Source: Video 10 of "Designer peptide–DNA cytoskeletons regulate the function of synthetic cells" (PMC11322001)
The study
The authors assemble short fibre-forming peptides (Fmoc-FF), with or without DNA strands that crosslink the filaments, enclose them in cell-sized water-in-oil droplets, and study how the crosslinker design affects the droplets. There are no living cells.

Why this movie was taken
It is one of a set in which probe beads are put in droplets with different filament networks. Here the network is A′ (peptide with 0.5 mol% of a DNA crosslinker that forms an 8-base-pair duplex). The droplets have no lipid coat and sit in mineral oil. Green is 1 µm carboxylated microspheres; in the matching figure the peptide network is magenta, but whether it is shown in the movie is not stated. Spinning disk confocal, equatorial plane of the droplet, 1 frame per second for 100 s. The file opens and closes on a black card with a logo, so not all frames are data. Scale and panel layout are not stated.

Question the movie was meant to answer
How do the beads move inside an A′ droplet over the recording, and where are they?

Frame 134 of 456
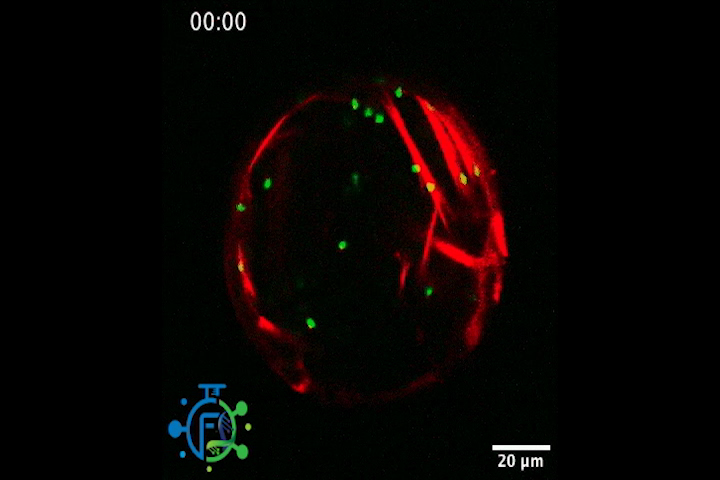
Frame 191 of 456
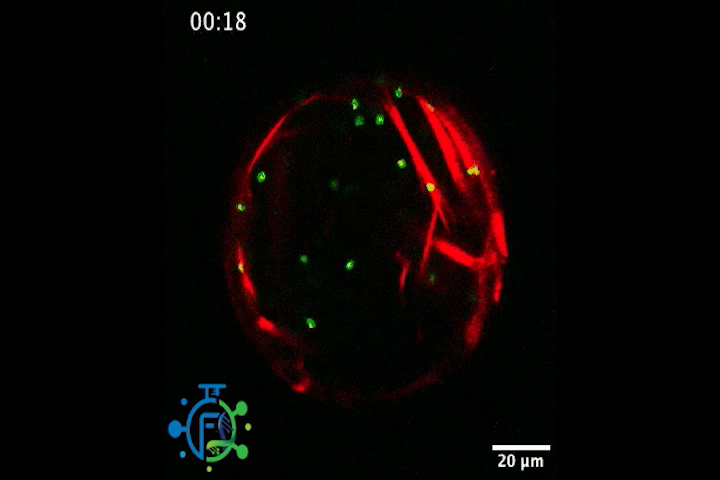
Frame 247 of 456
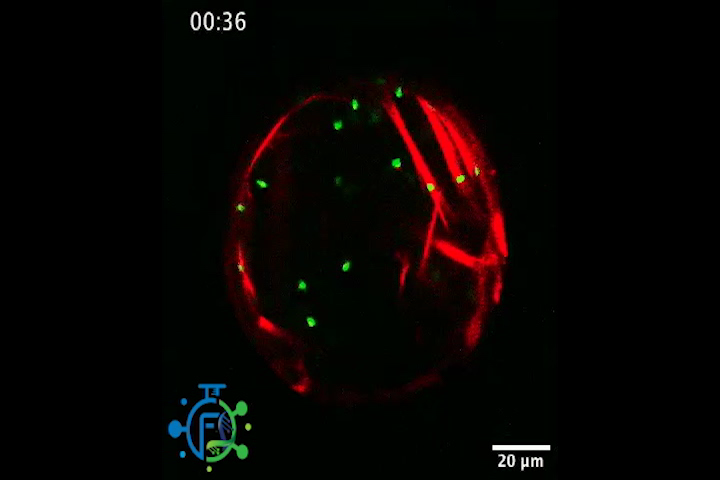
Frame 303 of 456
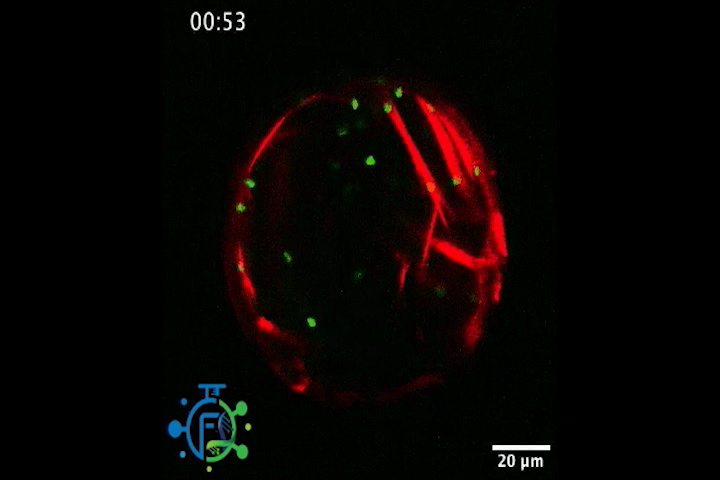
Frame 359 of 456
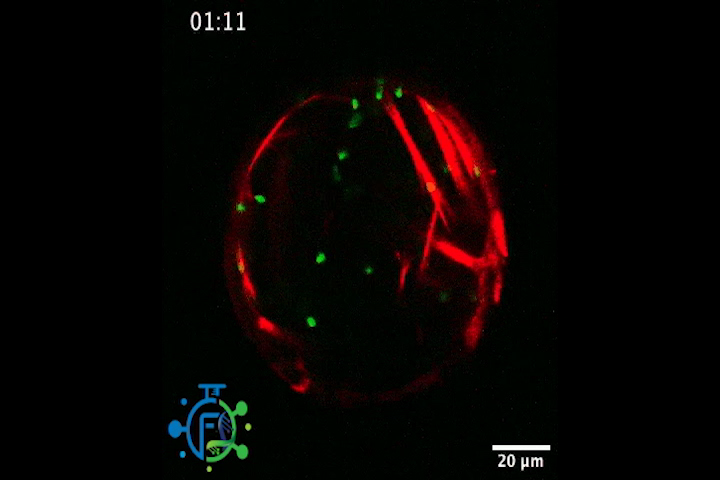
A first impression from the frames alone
A held interior bead slides along one line, with excursions that seem one-sided. Seen: the bead stays in focus at one place from 0 to 98 s, about 18 µm from the rim, with no visible peptide touching it. It slides over about 2.5 µm along one line but under 1 µm across it. New detail from the contact sheets: it mostly sits near one end of that line, and the clear excursions (frames 166–179, 344, 369) all go the same way, about 1.5 µm toward the lower rim, and return. Established: a free bead would wander about 12 µm in this time. Inference: one-sided excursions would suggest a bead leaning on an obstacle or sticky spot with a short tether, more than a bead in a symmetrical cage. It could report a sub-visible filament.

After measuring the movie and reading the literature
One trapped bead wobbles along a single line
In one droplet of artificial cytoskeleton, one of seven trapped beads touches no visible fibre and wobbles about 2.7 µm along a single line, going both ways and not provably to one side; what holds it was not seen.

First, the limits. This is one bead among seven held beads in one droplet. What holds it was not seen: a search for a faint filament through it came out negative, and the decisive tests, a z-stack or a pull, cannot be run on this file.

The droplet holds beads fixed to peptide, beads wandering through the lumen, and one bead that does neither. It stays for the whole recording and spreads 0.62 µm (SD) along one direction and 0.12 µm across it, over 2.7 µm. The other six held beads spread 0.05-0.16 µm and show no memory from second to second; this bead's correlation is 0.80. An elongated scatter alone is not special: one cortical bead is stretched 3.5 to 1 in nearly the same direction, and held beads in other droplets reach 3 to 4, but at a quarter of the amplitude or so. The two video fields agree, so interlacing is not the cause.

The one-sidedness is not shown. Beyond 0.7 µm there are four excursions each way; beyond 0.9 µm, three down and one up. Symmetrical motion with this much memory gives such skew in 6-11% of simulations, and removing one twelve-second visit leaves a symmetrical Gaussian. The first reader's leaning bead is therefore possible but unsupported. The bead is also less isolated than described: faint cortical peptide begins about 5 µm away.

My best explanation, an inference, is a soft trap: peptide too thin to see holds the bead loosely in one direction and tightly across it. The motion is about four times slower than free beads here and levels off within about ten seconds. A rail or slot fits the steady brightness; a swinging fibre tip fits the recoil. The failed filament search counts against both, though video compression could hide a thin filament.

The paper shows this bead in Fig. 5a without comment, describes trapped beads as cortical, and plots a rising mean MSD for trapped A' beads. In my tracks six fixed beads give a flat curve near 0.024 µm²; adding this one gives 0.045 rising to 0.132. Whether the published rise, to about 0.2, has the same source is untested.

Nothing of this amplitude appeared in the three other movies. The nearest work opened is the source paper itself. What is left as new is small: the line-like motion of one bead, and a caution about averaging trapped beads.

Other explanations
1. One-sided leaning on an obstacle with a short tether (first reader). For: skew 0.53-0.62; three of four excursions beyond 0.9 µm go down, toward the spur. Against: within chance for motion with this memory, and resting on one 12-s visit. About 15%, overlapping with the tether share above.
2. Bead on the free end of an anchored thin fibre swinging sideways. For: recoil, slowing, line not along the nearby bundle. Needed length 2.7 µm at actin stiffness, 4.9 µm at persistence length 100 µm, 10.5 µm at 1000 µm; the paper says only that FF fibres are stiffer than actin. Against: should swing as much in z and dim the bead (flux CV 7%, weak test); no fibre detected on the perpendicular. About 25%.
3. Free bead that happens to stay. Against: it would travel over 10 µm; MSD levels off. Under 1%.
4. Video or drift artefact. For: near-vertical line, and bead (354, 104) is elongated the same way. Against: the other held beads are still, video fields agree, amplitude 9-10 px. Under 5%.
5. Anything else that holds a bead (debris, undyed aggregate, a small interface). Not testable here. About 15%.

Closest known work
Nearest: PMC11322001 (source, opened): same droplet, trapped and diffusing A' beads, mean MSDs. Left as new: the shape and memory of this one bead's motion, and that it alone gives my held-bead average its rise.
PMC9359917 (opened, passages): apparent transport of vesicles and gold particles along DNA filaments in droplets. Same: cargo on a synthetic filament in a droplet. Differs: powered by RNase H on a designed track.
PMC8875184 (opened, passages): theory of a grafted stiff filament with a bead on its free end. Same: the swinging-tip rival. Differs: theory, magnetic bead.
PMC8292359 (not opened, search abstract only): pistons diffusing along hollow DNA origami filaments. Same: passive one-dimensional motion. Differs: designed nanometre parts.
Five of my searches on beads in filament networks or on fibres and tips gave no close match. Caging of beads in filament networks is well known (established knowledge).

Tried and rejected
Two-site or skewed histogram: not supported, not excluded. Curved path: none detected, weak limit. Faint filament in averaged red: spur 5-6 µm away only, side marks look like processing ringing; line filter negative along and across; other angles mixed, up to 1.2 at 150°, without a null for those angles. Red moving with the bead: not above null. Bulk FF beads sliding on fibres: tracker errors. Red-green offset as a second time sample: not used. A check tracks of s3 and s6 jumped to neighbours; outliers removed in checks. My first draft said the elongated shape was not shared by other held beads; that was wrong.

